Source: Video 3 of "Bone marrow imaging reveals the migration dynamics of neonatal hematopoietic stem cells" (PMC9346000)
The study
The authors image the marrow of the tibia in living, anaesthetised adult and neonatal mice, using a long-wavelength (1070 nm) two-photon laser through undrilled bone, to examine the behaviour of the animal's own, non-transplanted blood stem cells.

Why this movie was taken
It is the adult time-lapse. The mouse is an Hlf-tdTomato knock-in, in which tdTomato (red) is expressed under the promoter of the stem cell marker gene Hlf. The authors treat the two brightest cells in an imaged volume as stem cells and dimmer labelled cells as a group including differentiated progenitors. Blue is Qtracker 655, injected intravenously to mark blood vessels. Single panel after the title card. Z-stacks (5 µm steps) were taken every 4 min for 2 h; the typical field is about 600 × 600 µm. No clock or scale bar is visible in the frames supplied. The paper's time-lapse analysis used drift correction; whether this file is corrected, and how its frames map onto time points, is not stated.

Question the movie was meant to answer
How, if at all, do brighter and dimmer tdTomato-positive cells change position in adult tibial marrow over two hours?

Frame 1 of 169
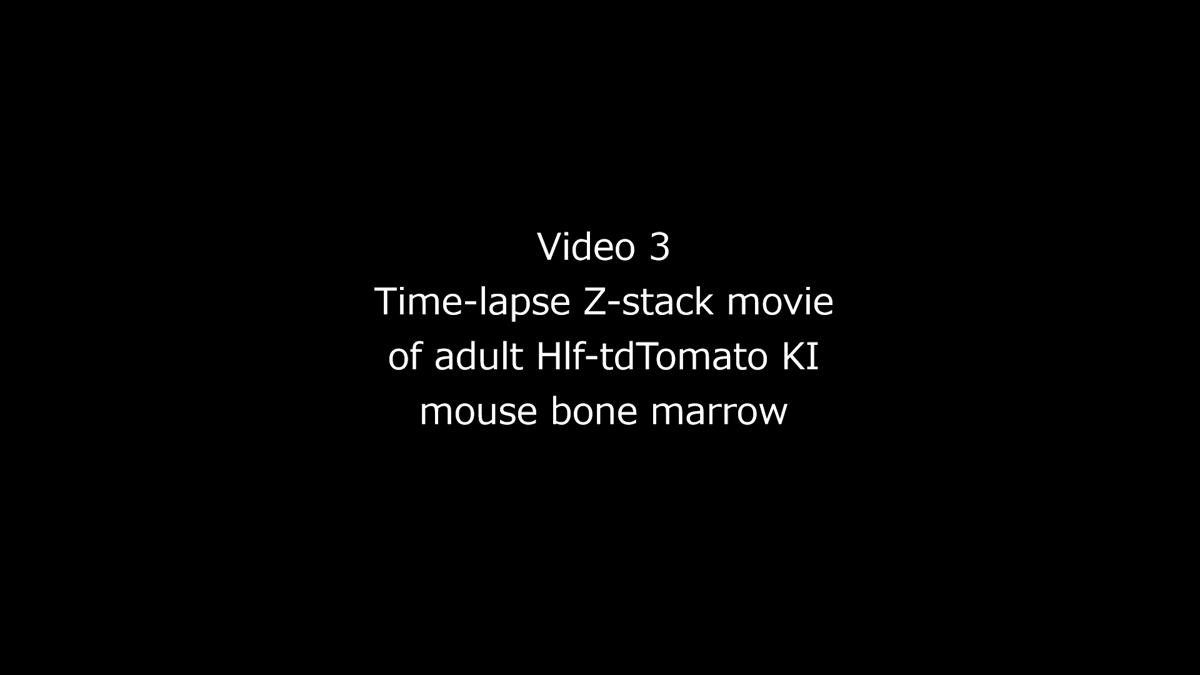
Adult tibial marrow is a packed blood-forming tissue threaded by thin-walled sinusoids, and its rare haematopoietic stem cells sit among far more numerous progenitors, maturing blood cells, stromal cells and endothelium. From other work, most adult stem cells are quiescent and are held near vessels and perivascular stroma by signals such as CXCL12, acting through CXCR4, and stem cell factor, acting through KIT. Progenitors divide more often, and mature cells leave through the sinusoidal wall.

HLF is a transcription factor that helps maintain stem cells, and its gene is turned down as they differentiate. tdTomato made under the Hlf promoter should therefore be strongest in stem cells and weaker in their progeny, although brightness only ranks the likelihood of stemness and the protein can outlast promoter activity. Qtracker 655 fills the vessels, giving a reference against which a cell's own migration can be told from shifting of the whole tissue.

The experiment asks whether brighter cells stay anchored in their niche over two hours while dimmer ones wander, or whether both move. This frame is only a title card confirming the adult Hlf-tdTomato knock-in, so no cell or vessel is visible yet and the marrow's starting state remains unknown.

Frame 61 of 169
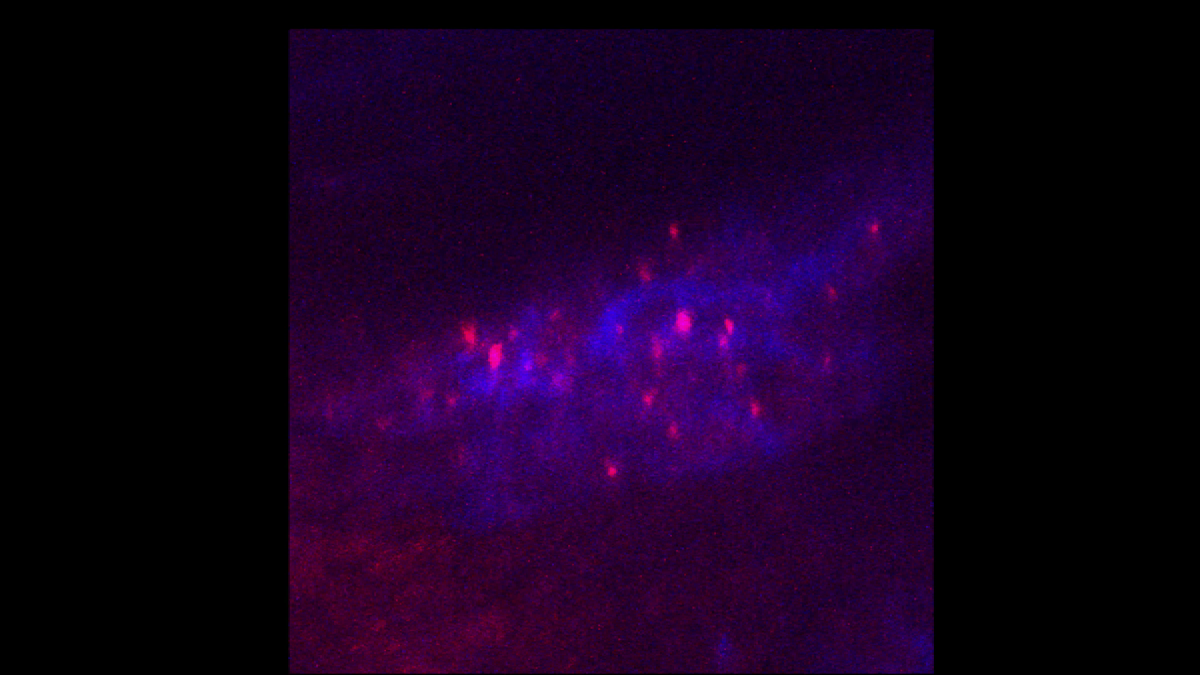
The marrow keeps its Hlf-expressing cells as scattered individuals within a vascular region: about twenty tdTomato-positive cells lie singly or in loose pairs where Qtracker fills broad, blurred vessels, probably sinusoids. Two cells are clearly brightest, and so are the likely stem cells by the authors' criterion. They sit well apart, one in the hollow of a curved vessel and the other at the edge of a second Qtracker-rich patch. That spacing fits separate perivascular niches, though overlap in depth could mimic vessel contact.

The many dimmer cells probably include progenitors that have turned Hlf down, although a deeper cell would also look faint. One close pair near the right-hand bright cell could be recent daughters or merely neighbours; no division is seen.

This is the first view of tissue, so it sets starting positions and says nothing yet about migration. The empty border around the field suggests drift correction, so movement should be judged against the vessels.

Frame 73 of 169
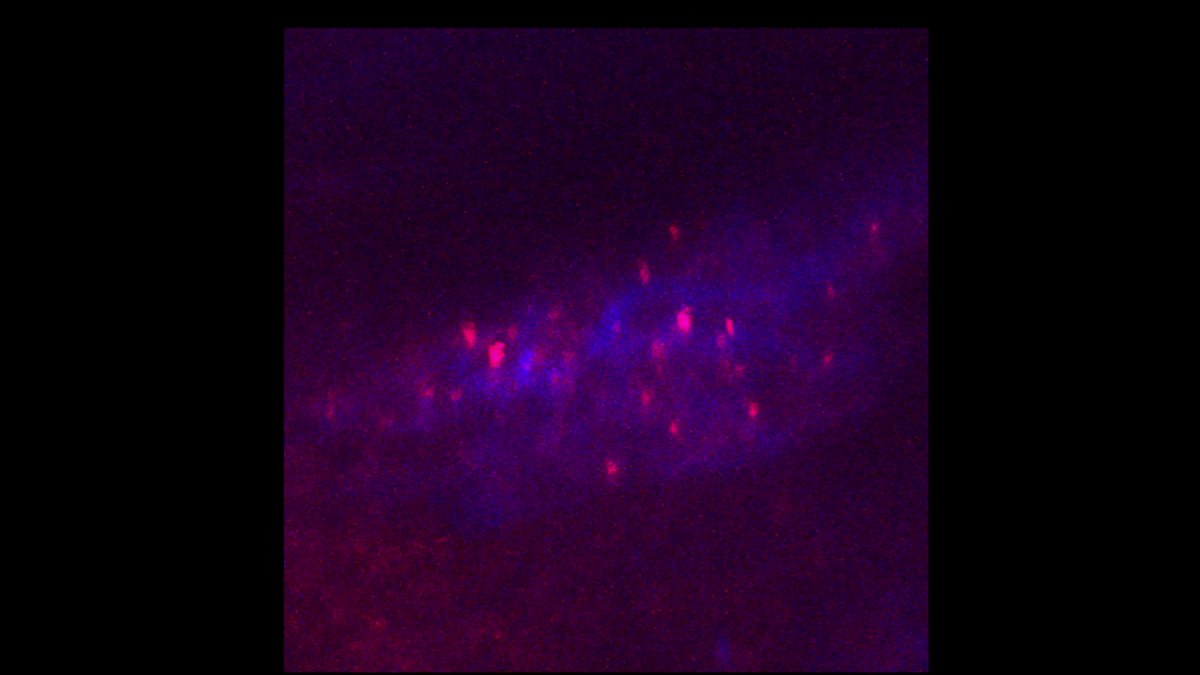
The Hlf-expressing cells are mostly holding their places rather than travelling through the marrow. Both likely stem cells keep their positions relative to neighbours and the curved vessel, as expected if adhesion and niche signals retain them, although neither was tested here. The imaged area shifts while the cells stay registered, which strengthens the case for drift correction.

Staying put does not mean being inert. The left-hand bright cell becomes broader with a notched upper edge by the end, and a dimmer cell at the lower edge of the cluster stretches obliquely, then becomes compact again. These changes could reflect actin-driven probing of the surroundings, but residual tissue motion could also distort outlines, especially as a nearby cell briefly elongates the same way.

The close pair neither merges nor separates clearly; its lower member fades, perhaps from a depth change. Qtracker also weakens, probably through clearance, leakage or altered focus, so it does not by itself show vessels closing.

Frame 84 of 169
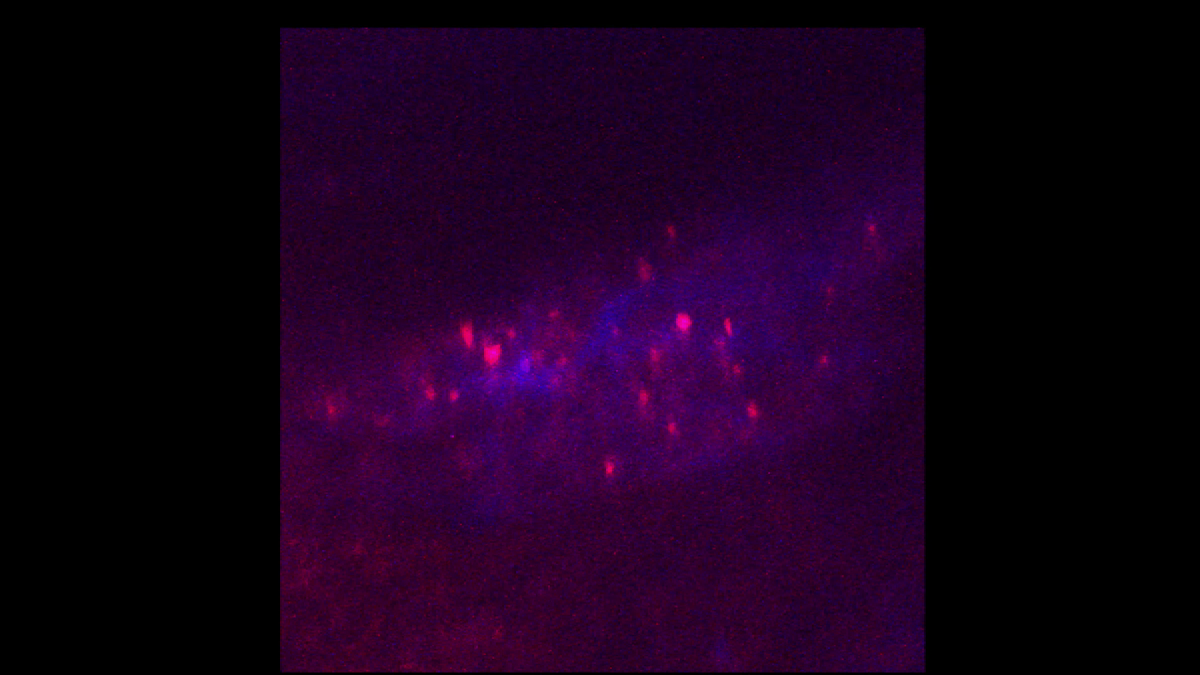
The Hlf-expressing cells are still resident rather than migratory: both likely stem cells keep their place among their neighbours, and dimmer cells also move by no more than about a cell width. No progressive separation between the two groups is visible yet.

The right-hand bright cell changes outline without travelling. It loses a small upward projection, becomes rounded, shows a notched upper edge, then rounds up again. The slender cell beside it bends into a chevron and straightens. The chevron lasts for one stack, and in that same stack the bright neighbour at the upper left of the left-hand stem cell hooks the same way at the same height, over 200 µm away. Two distant cells bending together points to pulse or breathing motion while those lines were scanned, not to each cell's own actin. That makes my earlier suggestion of probing much less secure, though the other outline changes are not all explained by it.

The faint lower partner of the slender cell remains in place, arguing against its departure or death. Qtracker fades further around the curved vessel without clear vessel remodelling.

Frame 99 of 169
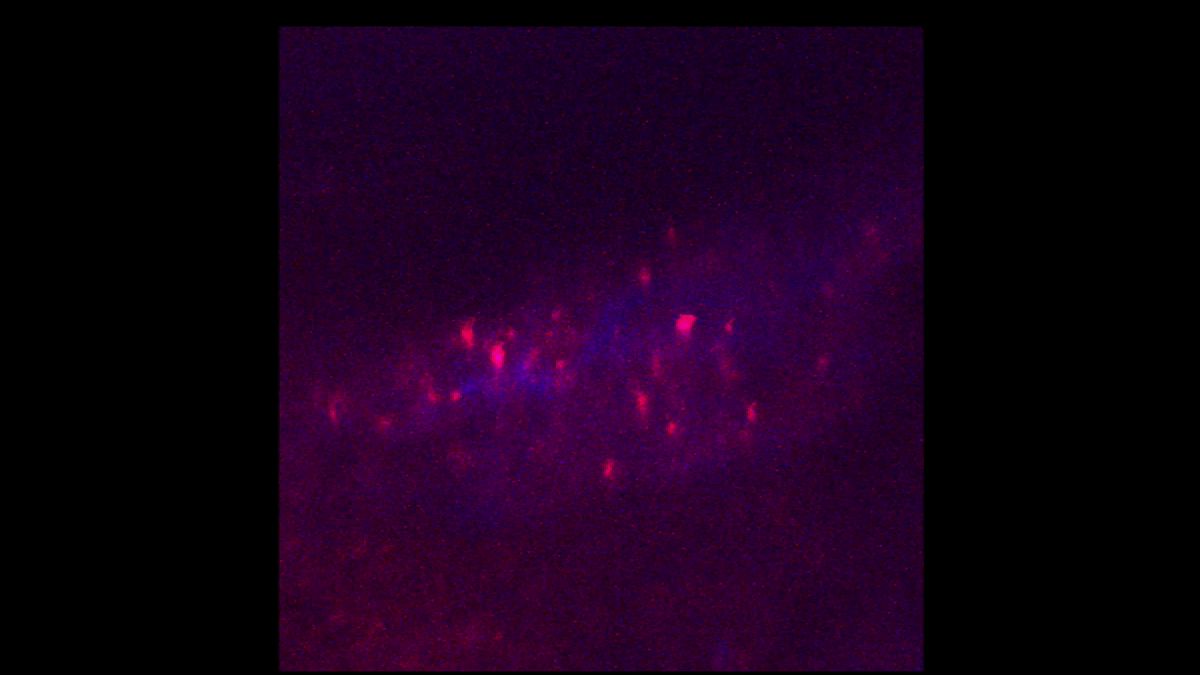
The likely stem cells remain resident, but the left-hand one changes outline most. It begins broad with a notched upper edge and, with one broader, taller stack in between, ends as a taller, slimmer form, while its centre shifts toward the right-hand stem cell by about a third of a cell width, 3 to 5 µm. Its upper-left neighbour stays put, so the gap between them begins to widen. Because that shift is not shared, it could be actin-driven reshaping or a small crawl within the niche, though rotation or a depth change would look similar.

The right-hand bright cell stays rounded until the last frame, when its upper edge flares sideways. Several dimmer cells lean or hook the same way then, so tissue motion during the scan explains this better than a protrusion.

Dimmer cells also stay within about a cell width of their places. Several on the right fade, including the slender one, more likely through a depth change than simultaneous loss of tdTomato. No dimmer cell visibly outpaces the bright pair, and Qtracker continues to weaken.

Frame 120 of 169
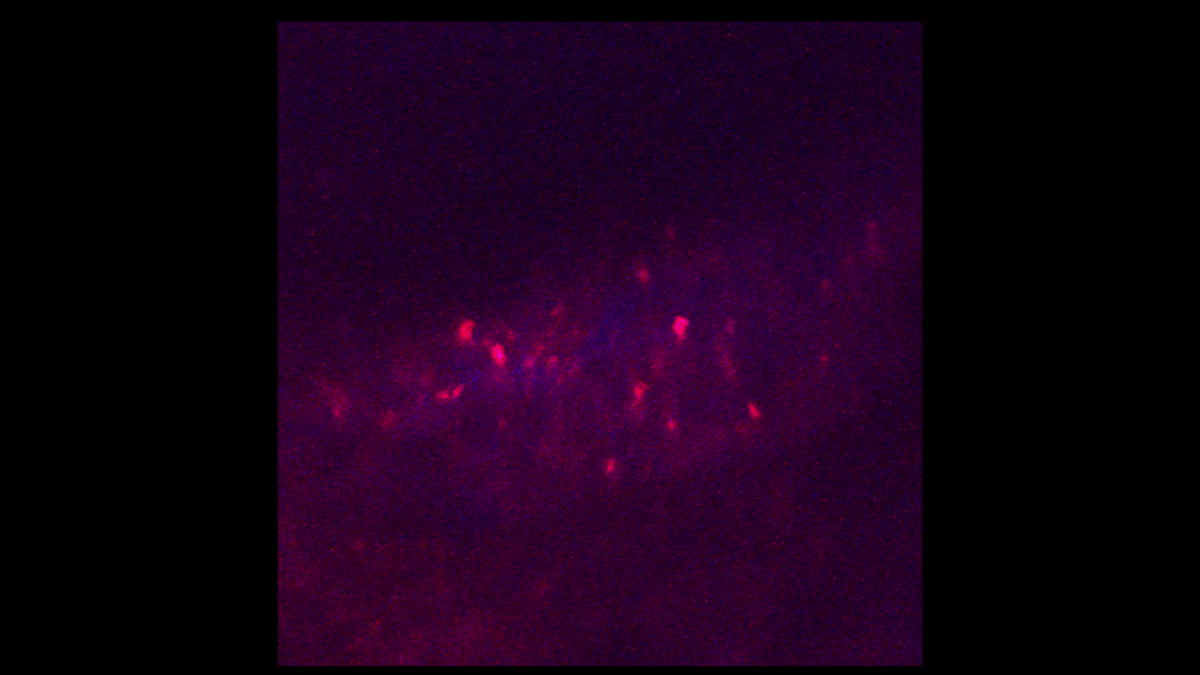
The most directed movement in this interval is in a dimmer cell, not in either likely stem cell. Below and to the left of the left-hand stem cell, at the tip of the second Qtracker-rich patch, the left member of a dim pair closes on its partner over successive stacks, by about 10 µm or one cell width, until the two nearly touch. The partner and the surrounding cells stay registered. At one stack every 4 min this is roughly 0.5 µm per minute, a slow crawl through the perivascular space or an extension toward the neighbour, although signal rising into focus between them could look similar. Because they converge, this does not look like a division.

The likely stem cells remain resident. The left one tilts, briefly broadens with a notched top, then becomes oblique again, so its earlier narrowing now looks reversible rather than a sustained change. The right one alternates between flared and round, then ends narrower and about a third of a cell width off, which could be slight repositioning, a depth change or scan-time motion.

The faded slender cell remains faintly in place. Qtracker dims further, weakening the vessel reference.

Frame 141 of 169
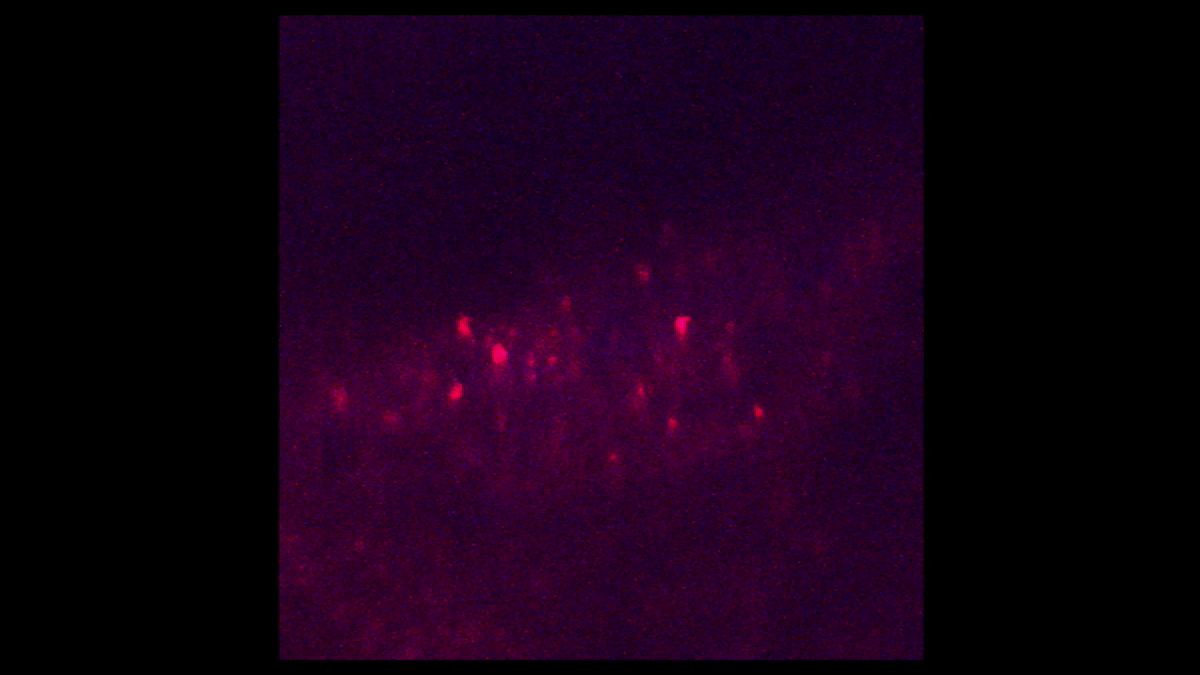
The dimmer pair below and to the left of the left-hand stem cell finishes its convergence. The two bodies join into a bilobed, then oblique shape, which shortens into one compact cell-sized body, brighter at its peak, where the right-hand member had been. The left-hand signal did not simply drop out of focus, because the combined tdTomato signal is roughly kept as the two come together. Two separate bodies with a dark gap of about two cell widths between them were seen at first, so the simplest reading is one cell crawling up to and over or under its neighbour. A single stretched cell drawing in its left end by actomyosin contraction would need a link too thin to see, and true fusion is unlikely.

The likely stem cells remain resident. The left one twice extends a small leftward point, then ends rounded, while the right one's upper edge flares again and it stays narrower than at the start, so these are mostly brief outline changes without net travel.

The dim cell lowest in the cluster fades and edges toward the others by at most about a cell width, perhaps while changing depth. Qtracker is now nearly lost, so neighbouring cells serve as the better position reference.

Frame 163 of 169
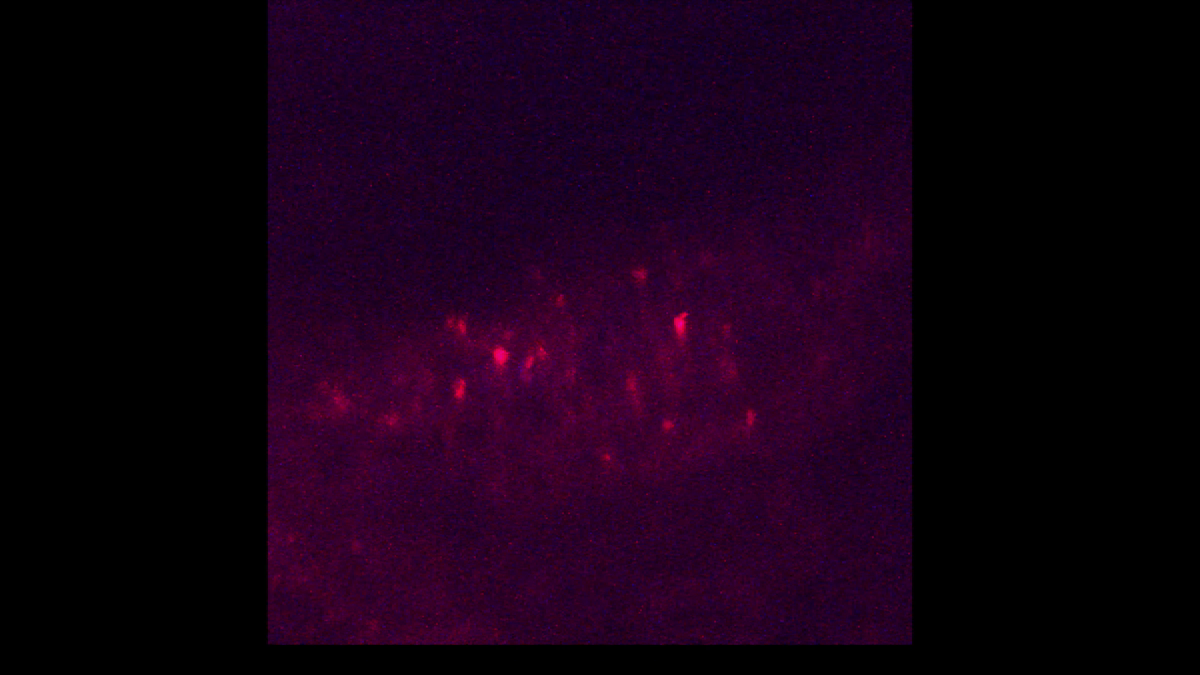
The marrow still holds both likely stem cells in their neighbourhoods, while small dimmer cells close by continue to rearrange. Just to the right of the left-hand stem cell lie three faint spots. Two stay in place one below the other and blend into an oblique body, while the third approaches them from the right and shifts upward, by roughly one spot width. Some of this shift is shared by cells farther right, including a central dim cell that drifts the same way, and so reflects tissue deformation, but the approach slightly exceeds it. A short crawl or cell elongation is plausible, as is signal rising into focus. The oblique body's lower end overlaps weak Qtracker, but this is where the second vessel-rich patch lay, so residual vessel dye is the simplest reading and uptake by the cell is not shown.

The bright upper-left neighbour stretches, then fades into two weak spots. It may be extending or leaving the focal range; nothing here establishes division.

The left stem cell becomes tall, then rounds up again, and its centre shifts away from that neighbour by less than half a cell width. The right one narrows and regains an upper projection. Neither travels far, so local reshaping and small shifts remain the best reading.

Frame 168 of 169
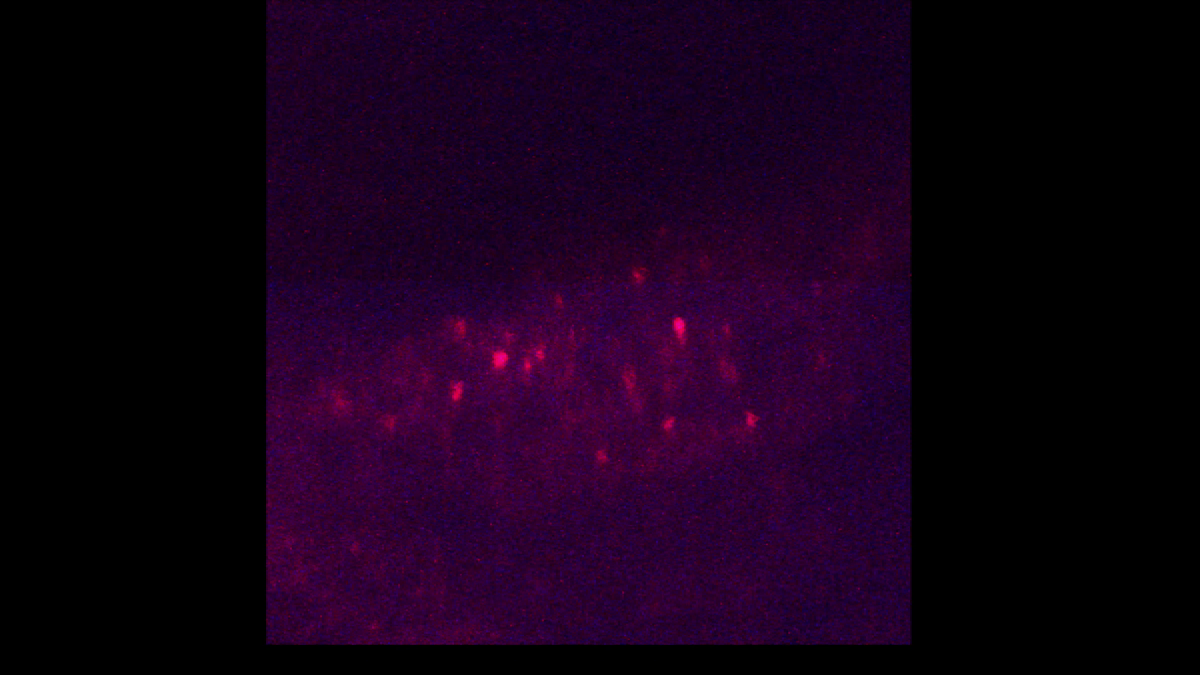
The likely stem cells end the movie still resident in their original neighbourhoods. Between the last two distinct stacks, the right one loses its upper projection and becomes a smooth oval while the left one stays rounded. The projection was therefore brief, although the right cell has stayed narrower than at the start, as a change of orientation or depth could explain. Over the whole movie the right cell is displaced by about 5 µm and the left by about 9 µm relative to the other labelled cells, both less than a cell width.

The dimmer cells also stay local. The upper-left neighbour's two weak spots become one compact but fainter body, which gives no support to division and favours a change in shape or depth. The oblique body beside the left stem cell shortens to a small spot still separate from its neighbour. Its Qtracker overlap is no longer distinguishable, but the rising haze could hide it, so vessel contact stays undecided. The lower-right cell becomes angular, from either cortical remodelling or scan-time motion.

The Qtracker-channel haze rises below a sharp horizontal edge, indicating a detection change rather than vessels refilling.

Overall, both groups reshape or shift locally, with no clear difference in travel; niche retention is plausible but untested here.

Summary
Adult marrow keeps rare stem cells among progenitors and maturing cells around sinusoids. From other work, CXCL12 helps keep stem cells mostly non-motile there [PMC3818832], and Hlf falls as they differentiate. Here about twenty tdTomato-positive cells lay scattered in a vascular region, the two brightest being the likely stem cells (frame 61). The tissue frames hold 29 distinct stacks, so at one every 4 min they span about 112 min.

Both likely stem cells stayed resident from frame 61 to 168 while their outlines changed: the left was slim around frame 99 and round at 141 and 168; the right flared and notched briefly, then stayed narrower from about frame 114. Dimmer cells also remained mostly local. The clearest directed movement was in a dim pair below and to the left of the left stem cell, whose left member closed on its partner until they formed one compact body (frames 99–141). No division or vessel entry was established. Qtracker faded steadily until vessels were no longer a reliable reference.

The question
The movie answers partly. Assuming a 600 µm field and measuring against the other labelled cells, the right stem cell ends about 5 µm and the left about 9 µm from its start, each less than a cell width. Ten dimmer cells end about 1 to 18 µm away, with a middle value near 7 µm, so the ranges overlap. One dim cell goes further, about 25 µm, before joining its partner. The dimmer cells are thus more variable, but a general difference is not shown. Transplanted mouse stem cells move less than progenitors [PMC4649139]. Two bright cells, uncertain identity of faint cells, changing depth and residual deformation prevent a firm comparison here, and adhesion was not tested.

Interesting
1. The left stem cell and its bright upper-left neighbour, the third-brightest cell, move apart from about 30 to 47 µm between frame 91 and the end. Each shifts by about 9 µm, in opposite directions, and the neighbour hardly changes its distance to the right stem cell, so this is not simply a progenitor leaving. Confidence in the separation is high, in active migration low, because the neighbour also fades and depth-dependent deformation could contribute. Three-dimensional tracking against bone, with CXCR4 blockade, would test it.

2. Both likely stem cells change outline without travelling far (frames 73–168). Some distortions are scan-time motion: at frame 77 the slender cell's chevron and a hook in a cell over 200 µm away bend the same way at the same height. Cortical actin activity may explain others, such as the left cell's slower narrowing. Confidence in the changed outlines is high, in an active cause low. Faster, pulse- and breathing-gated stacks with an actin reporter would help, using euthanised marrow to measure imaging distortion.

3. Two dim cells at the edge of the second Qtracker-rich patch become one compact, brighter body (frames 99–141), the left one closing at roughly 0.5 µm per minute while the right stays put. This is most simply one cell crawling onto another in projection; one cell retracting an unseen thin link is less likely. Confidence is high for the convergence and low to moderate for its cause. Multicolour membrane labelling with finer optical slices would distinguish them.

